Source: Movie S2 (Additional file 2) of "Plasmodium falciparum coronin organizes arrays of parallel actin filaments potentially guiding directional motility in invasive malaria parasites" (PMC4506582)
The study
Malaria parasites move by gliding, using an actomyosin motor, and have few actin regulators. The authors purify the N-terminal beta-propeller domain (residues 1-388, PfCor-N) of the parasite's coronin, a member of a family of actin-binding proteins, and test what it does to actin filaments in vitro; they also locate the protein in parasites.

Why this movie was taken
It is the full-field view of actin polymerising with PfCor-N; a companion movie shows actin alone. There are no cells: purified rabbit skeletal muscle actin, about one third labelled with Oregon Green, is induced to polymerise in a flow chamber and filmed by TIRF microscopy, which shows fluorescence close to the glass. Single panel, greyscale; brighter means more labelled actin. PfCor-N itself is not labelled. Printed label: 3 µM actin + 100 nM PfCorN. 45 frames; the printed clock runs from 00:00 to 07:20 (apparently min:s, about 10 s per frame; the methods say 15 s). Scale bar 5 µm.

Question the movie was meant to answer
How do actin filaments grow, and how do they become arranged relative to one another, when PfCor-N is present?

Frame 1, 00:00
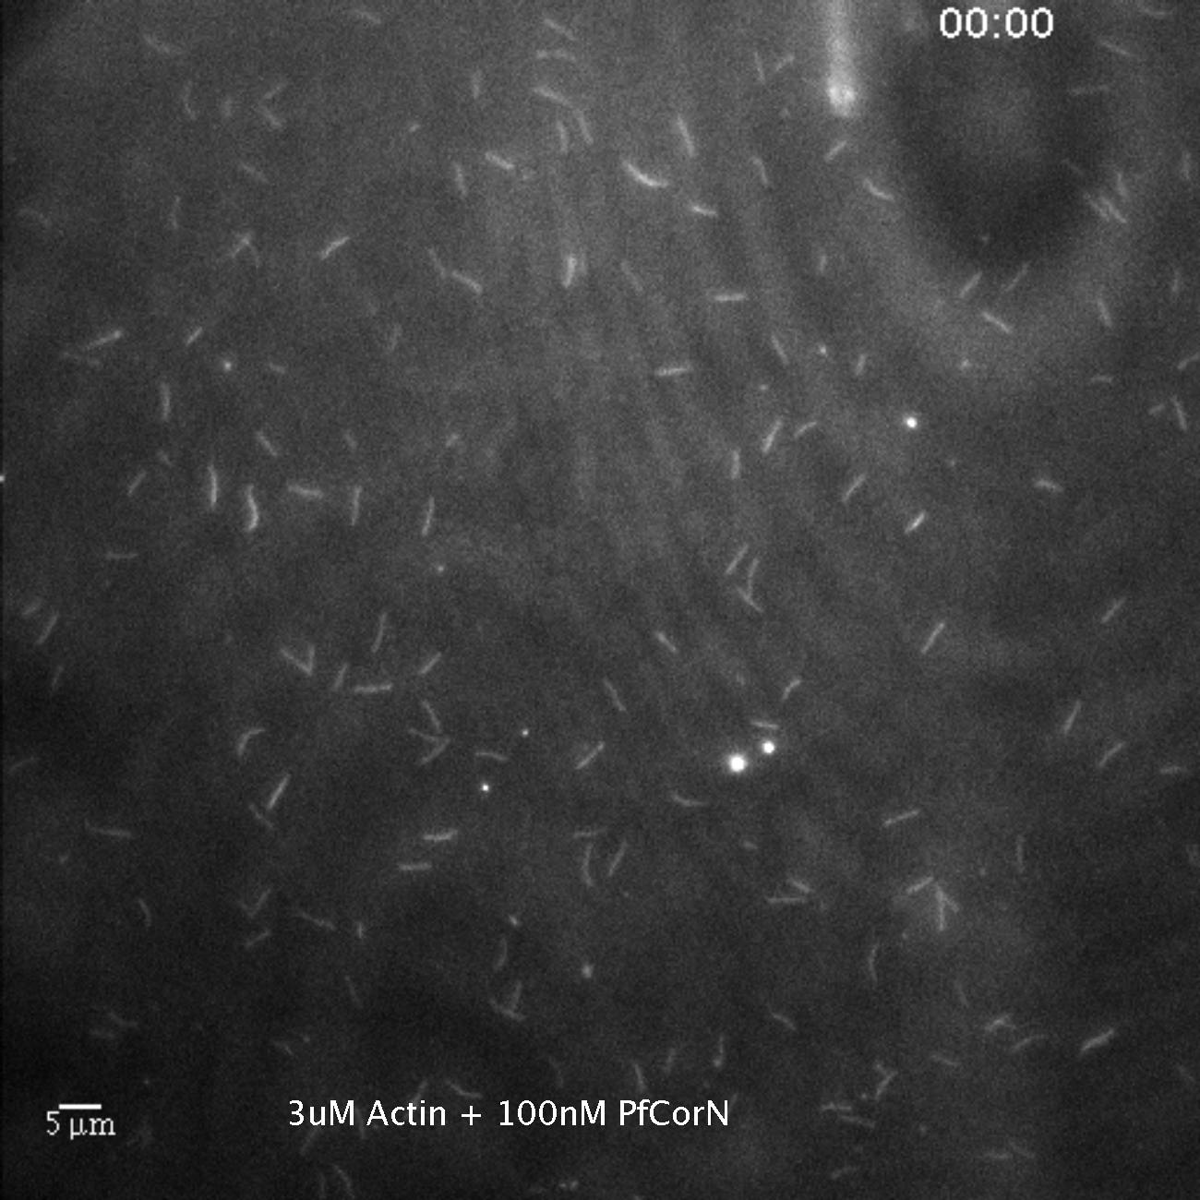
The system is purified actin assembling without any cell. ATP-actin monomers first form unstable nuclei, then add to both ends of the filament, much faster at the barbed end. PfCor-N is unlabelled and present at about one molecule per 30 actins, so its action can only be read from how the labelled filaments behave. Coronins elsewhere bind filament sides, and many can bundle them. The experiment therefore asks whether this domain changes elongation, or makes filaments meet, align and stay together. An isolated propeller would need two actin-binding surfaces, or self-association, to crosslink.

Nucleation is already under way at clock zero: scores of short filaments, mostly about 3-5 µm long, lie near the glass. At textbook barbed-end rates for 3 µM actin (roughly 5 µm per minute), these are probably about a minute old. The diffuse glow between them probably includes much unincorporated labelled monomer, leaving ample fuel for growth. Most filaments are separate, point in all directions and are similarly faint, as expected of single filaments. A few touch or cross in V shapes, which chance landing could explain, and a few are brighter, perhaps already paired. The compact bright spots are probably aggregates. No widespread bundling is evident yet; filaments this short and sparse seldom meet.

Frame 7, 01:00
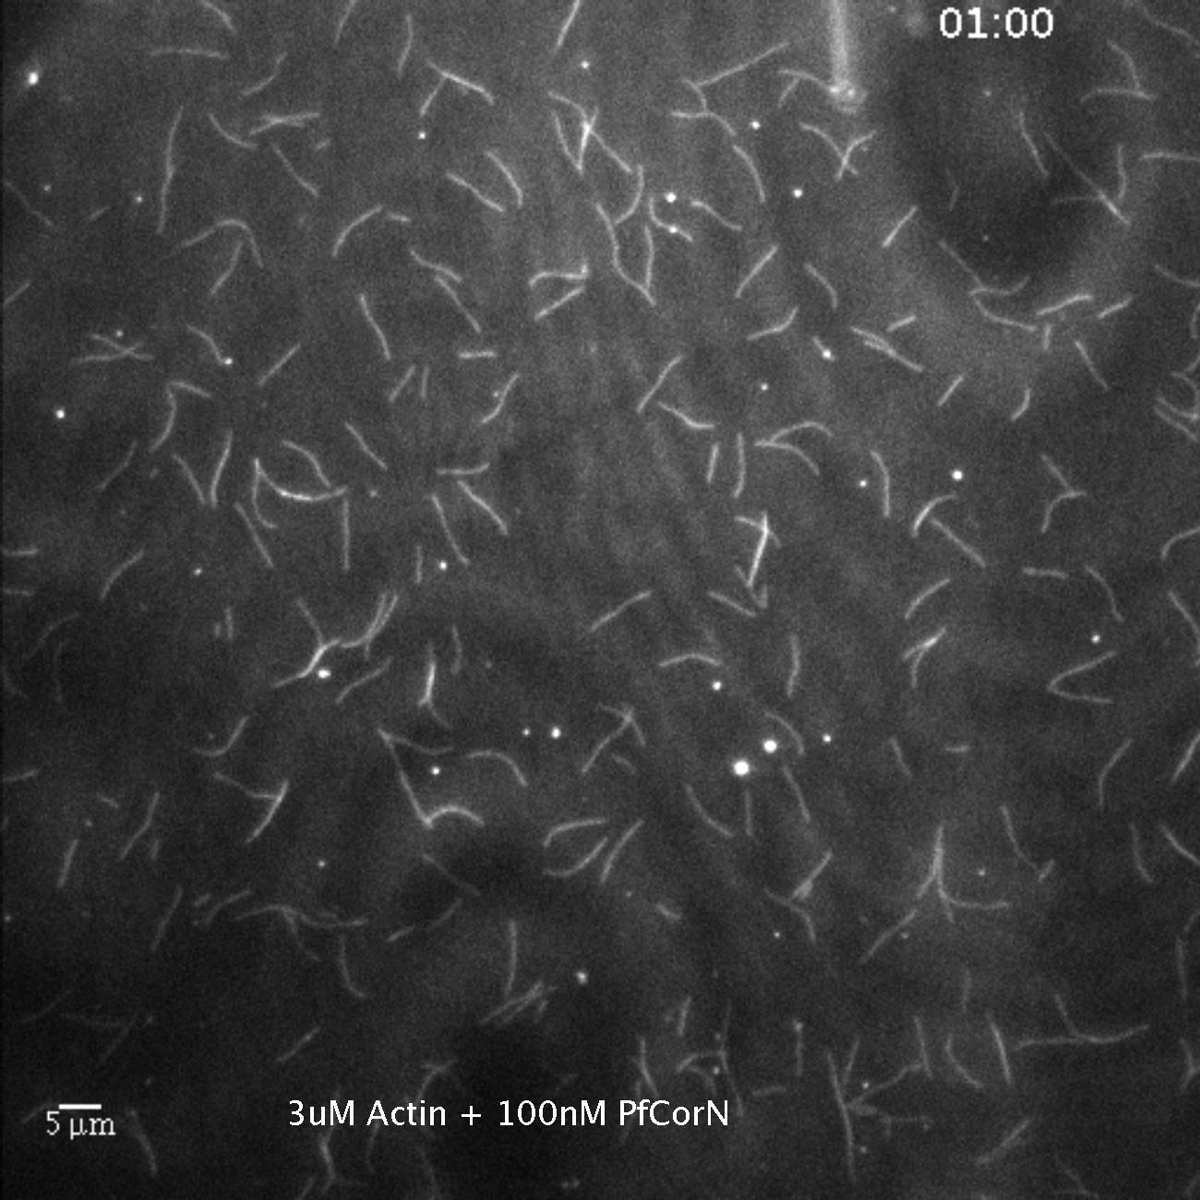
Elongation dominates this minute, and stable side-by-side contacts are beginning. Typical filaments roughly double, from about 3-5 µm to 7-10 µm, and followed individually they gain about 4.2 µm per minute on the printed clock. In the actin-alone companion, filaments gain 3.7-4.4 µm per minute on the same kind of clock, so PfCor-N causes no clear change in monomer addition. The absolute rate is less certain: enlargements of these same frames are timed at 13 s each, which would make it about 3.2, below the textbook 5. More filaments have also appeared, by new nucleation or by landing from solution.

The filaments still swing and bend, so longer ones sweep more area and meet neighbours. One V pair noted at clock zero closed into a straight rod by 00:30, about twice as bright as nearby single filaments, as expected of two in register. That rod persists, now crossed or forked at its ends. Its lower end has stayed put while its upper end advances at about filament pace, so both filaments probably grow from barbed ends on the same side. Another cluster, brightened along a shared segment, has become a Y-shaped junction. Lengthwise, lasting overlap suggests zippering, probably through PfCor-N crosslinks. Most filaments remain single.

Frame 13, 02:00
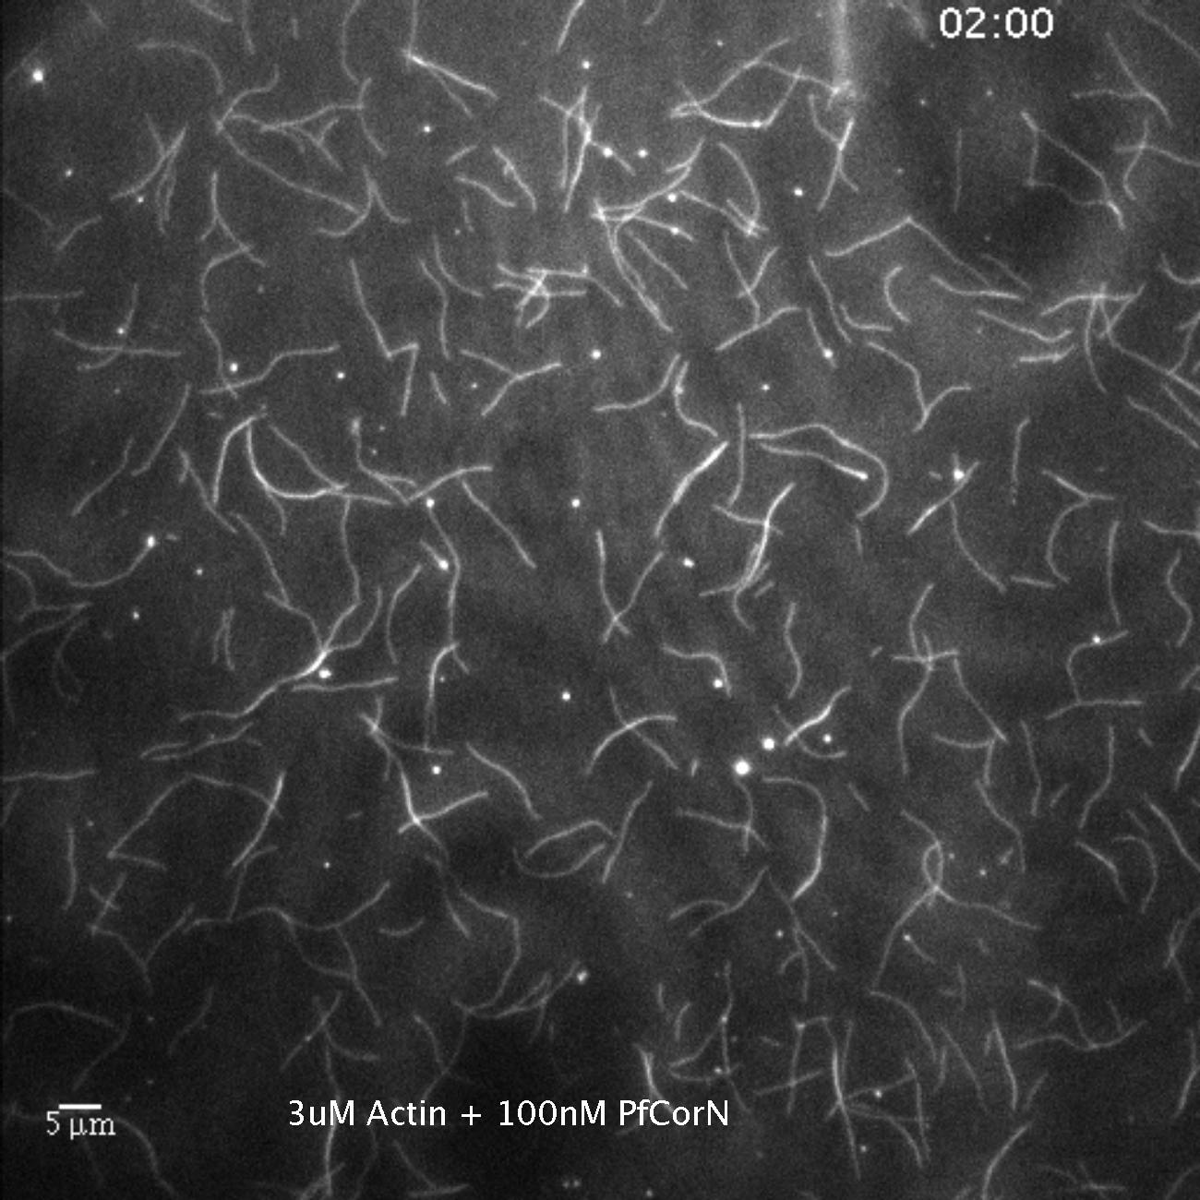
Elongation continues at nearly the same pace while side-by-side association spreads, turning isolated filaments into small connected groups. Typical filaments now reach roughly 11-15 µm, another 4-5 µm in a minute, so the monomer pool is not yet limiting growth. Longer filaments bend more and reach more neighbours.

The first rod and the Y-shaped junction both persist. A second bright rod appeared by 01:30 and has held since, its brightness suggesting two or more filaments in register. Nearby, several filaments have gathered into a fan with a brighter shared vertex. No branching factor was added, so such forks are better read as partly zippered filaments with free ends than as branches. The first rod now curves and splays at one end, so the contacts hold filaments together without making a stiff, fully locked bundle.

Sparse PfCor-N crosslinks would probably produce this, though crowding remains possible. Many filaments are still single, and some crossings show no lasting alignment.

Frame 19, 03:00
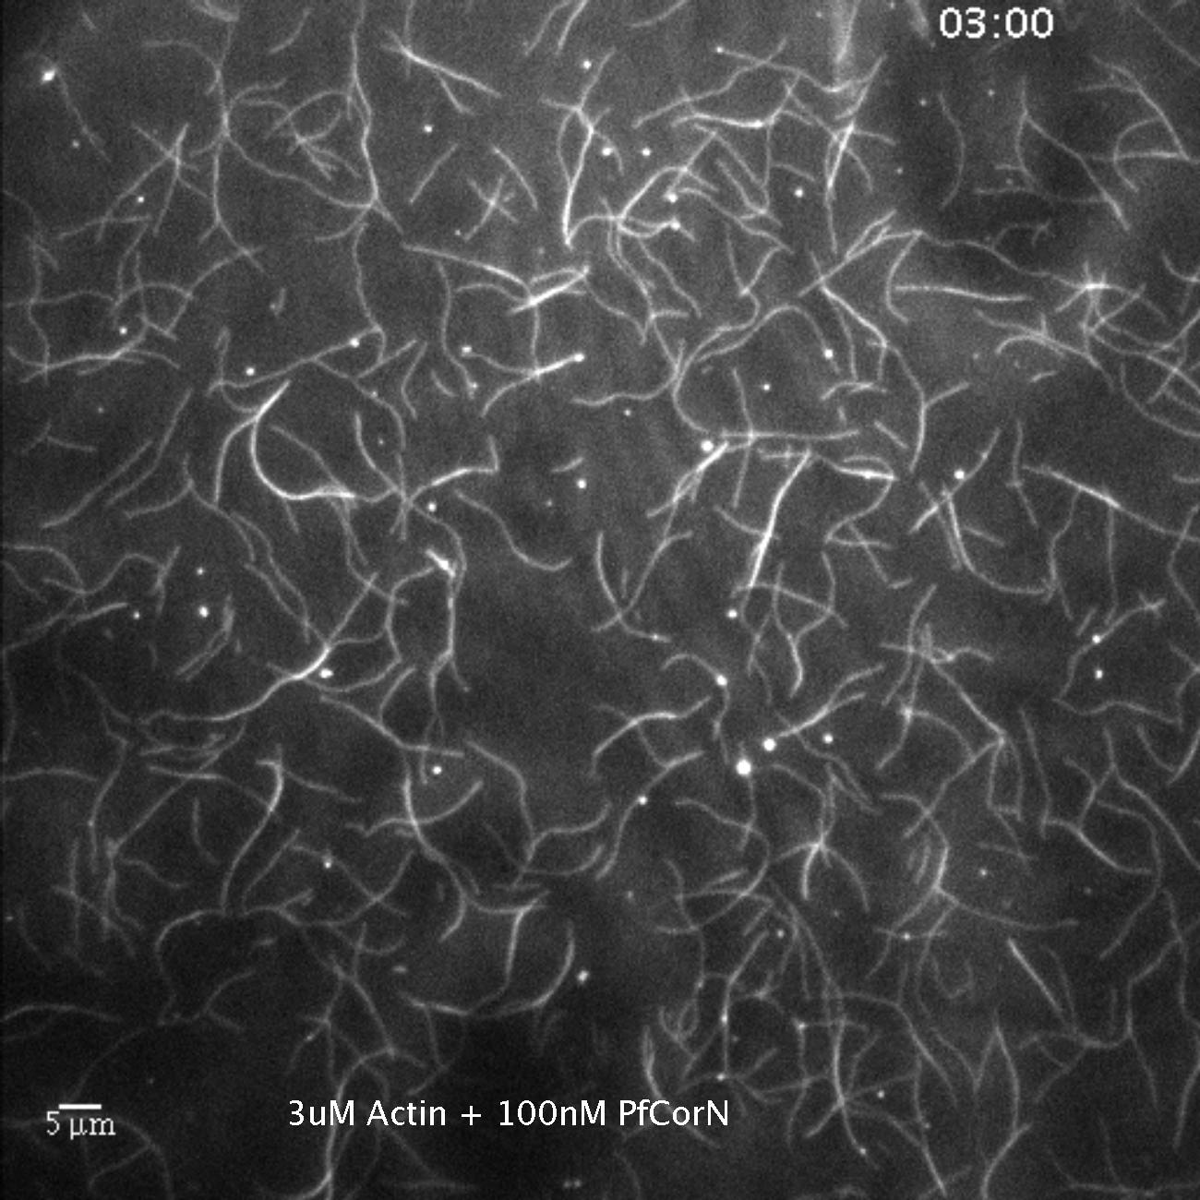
Zippering now visibly turns crossings into parallel contacts, while elongation continues. A tangle of short crossing filaments collapses over the minute into a brighter, largely aligned bar. Two filaments that merely met near their ends at 02:00 share a bright stem about 3 µm long by 02:30 and 5 µm by 03:00, forming a looped, forked bundle. Its fork and the free end of one arm hardly move; the stem tip advances at about the pace of a growing filament. The simplest reading is that both filaments add monomer at barbed ends pointing along the stem, so they probably lie parallel.

The first rod, splayed at 02:00, closes by 02:30 into a straighter rod about 16 µm long. Its lower end has stayed fixed since 00:30 while its upper end has advanced roughly 10 µm, again fitting parallel filaments growing from the same side. Its straightening suggests they now resist bending together.

Probably thermal motion brings filaments close, then bound PfCor-N holds each new overlap and favours the next. The order remains loose: another rod has frayed, the fan's vertex has rearranged, and the Y-shaped junction stays forked.

Many traceable filaments now reach roughly 14-20 µm, so monomer is still being added. More filaments near the glass are joining a sparse web, but many remain single.

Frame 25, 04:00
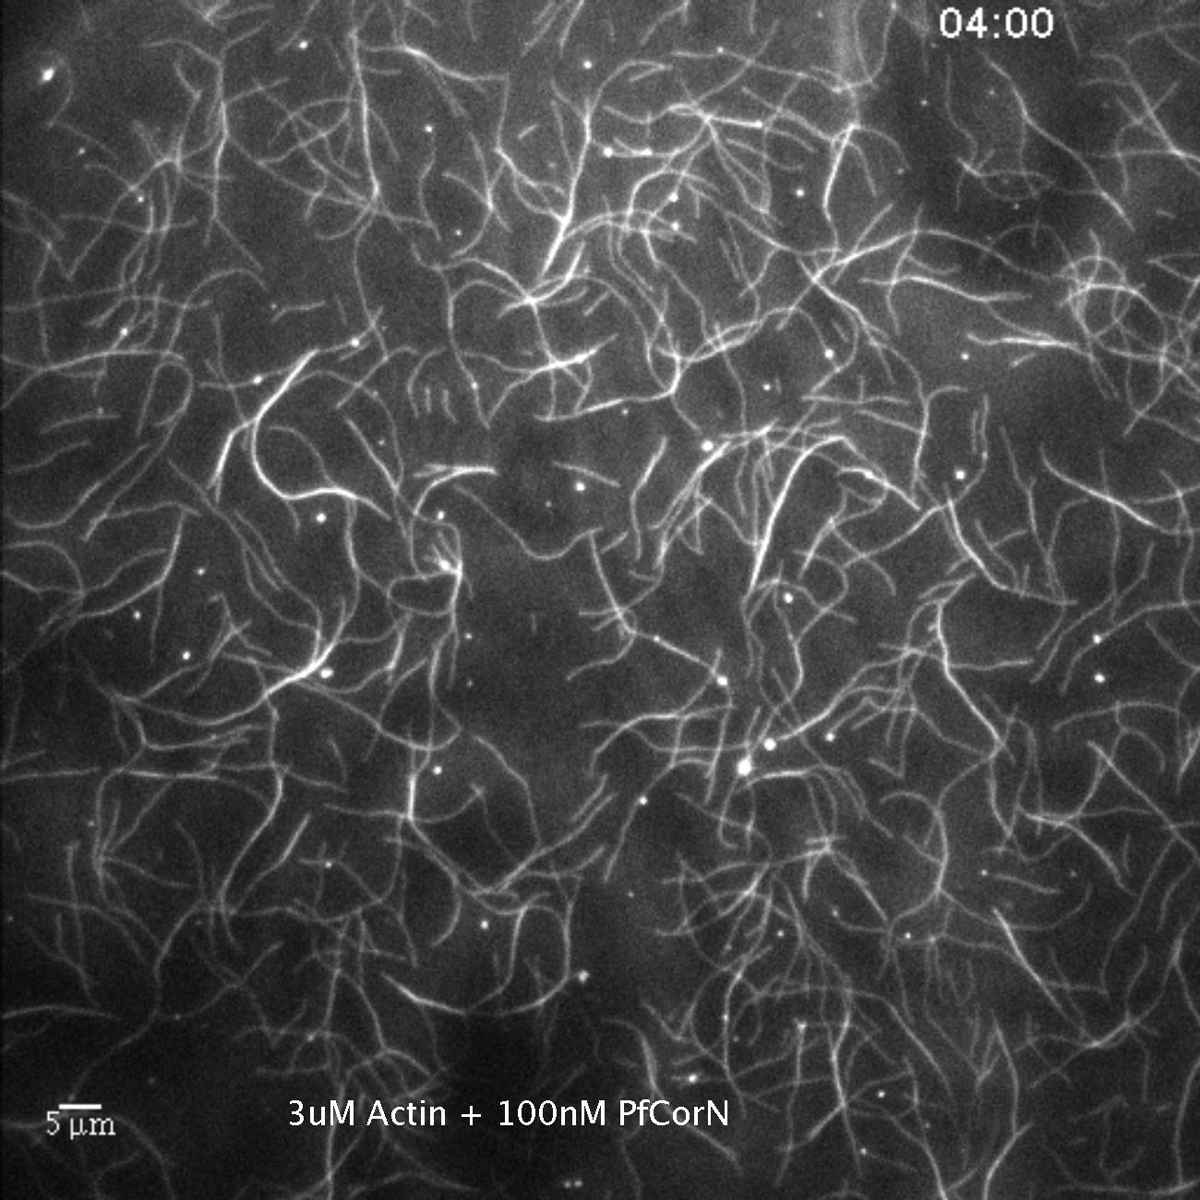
Bundles are now lengthening and joining into a more connected web. Filament mass near the glass rises by roughly a fifth this minute, so polymerisation continues with landing probably contributing, although crossings hide most single-filament ends. The first rod, straight since 02:30, keeps its bright shaft while its upper end extends into a curved arch that meets neighbouring filaments. The looped bundle's stem doubles from about 5 to 11 µm along the path of a nearby thin filament, at about the pace of free filament growth. Its fork does not move, so the stem lengthens mainly at its tip: growing barbed ends probably extend it, rather than arms zipping together.

Elsewhere, two neighbouring filaments draw together by 03:30 and hold a brighter shared stretch through 04:00, supporting progressive zippering. Bonds remain reversible or incomplete: the bar that looked aligned at 03:00 has opened into splayed arms around a bright junction. Weak PfCor-N crosslinks would probably allow both capture and fraying. Faint, closely spaced parallel lines need caution, since one swinging filament may be recorded several times. Many filaments remain single.

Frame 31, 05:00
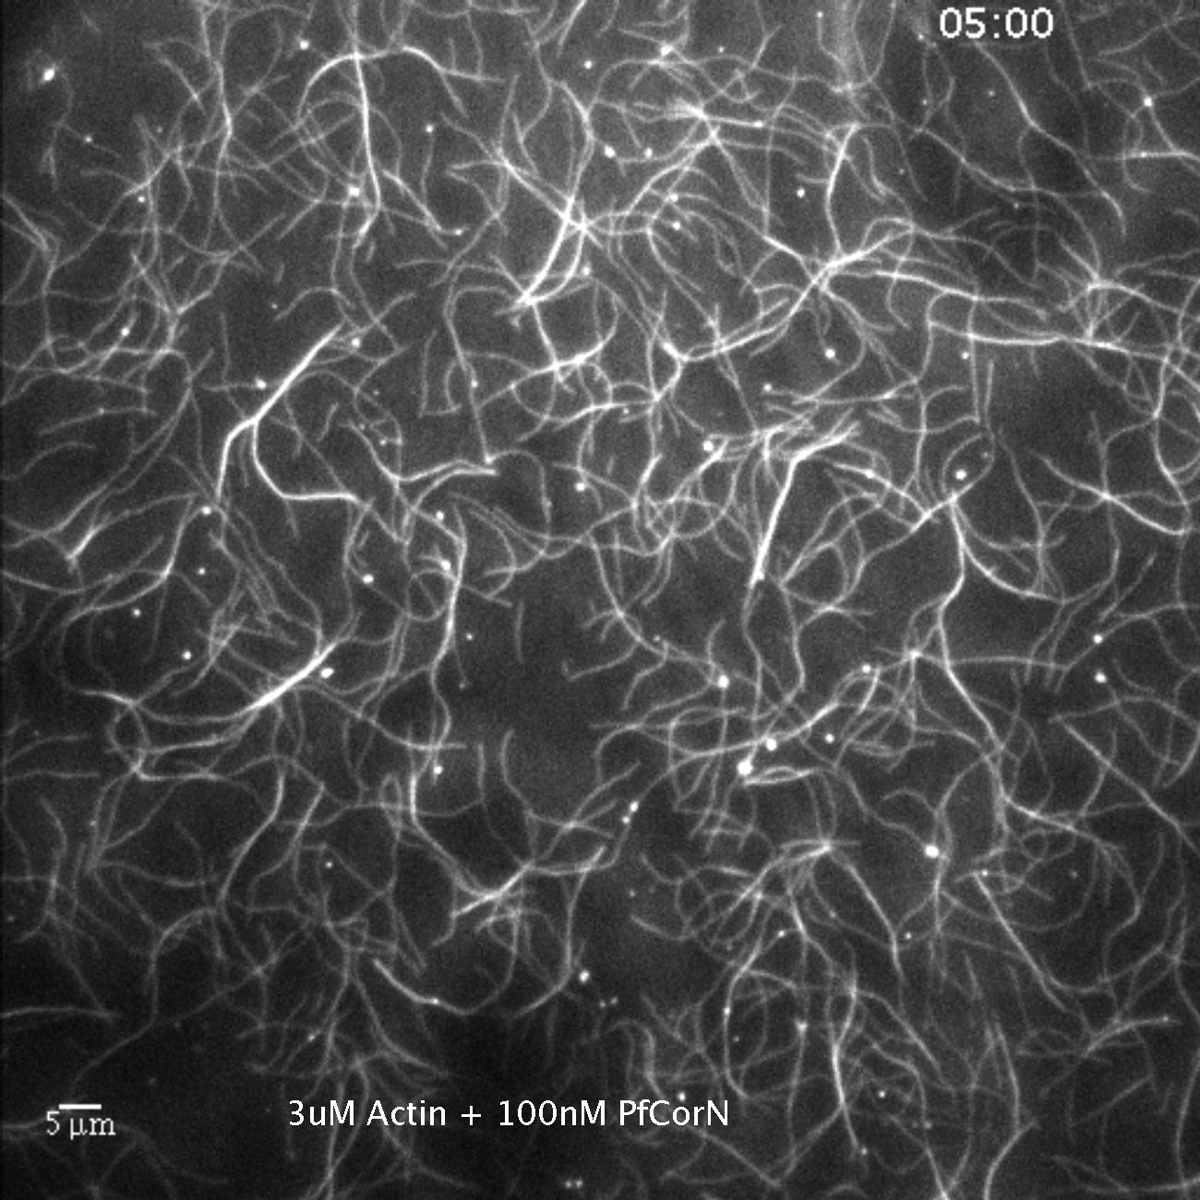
Bundles now join into cables longer than most single filaments that can be traced. Toward the right edge, separate bright segments link into one nearly continuous path of roughly 40 µm, with neighbouring filaments converging on it. Overlapping filaments, held side by side and still elongating, would build such a cable. Filaments also fill formerly sparse gaps by growth or landing.

Zippering can stall: by 04:30 two bright strands run side by side between shared junctions, and they still enclose a narrow slit at 05:00. Probably their pinned ends and resistance to bending keep the middle from closing. The looped bundle's fork stays in place while its stem straightens and lengthens by about 4 µm, close to the early elongation rate, so the monomer pool is probably not yet limiting. The arched bundle keeps its shaft but loses its smooth arch, its end splaying among neighbours, so peripheral contacts remain weaker than the core. This fits sparse, reversible PfCor-N crosslinks.

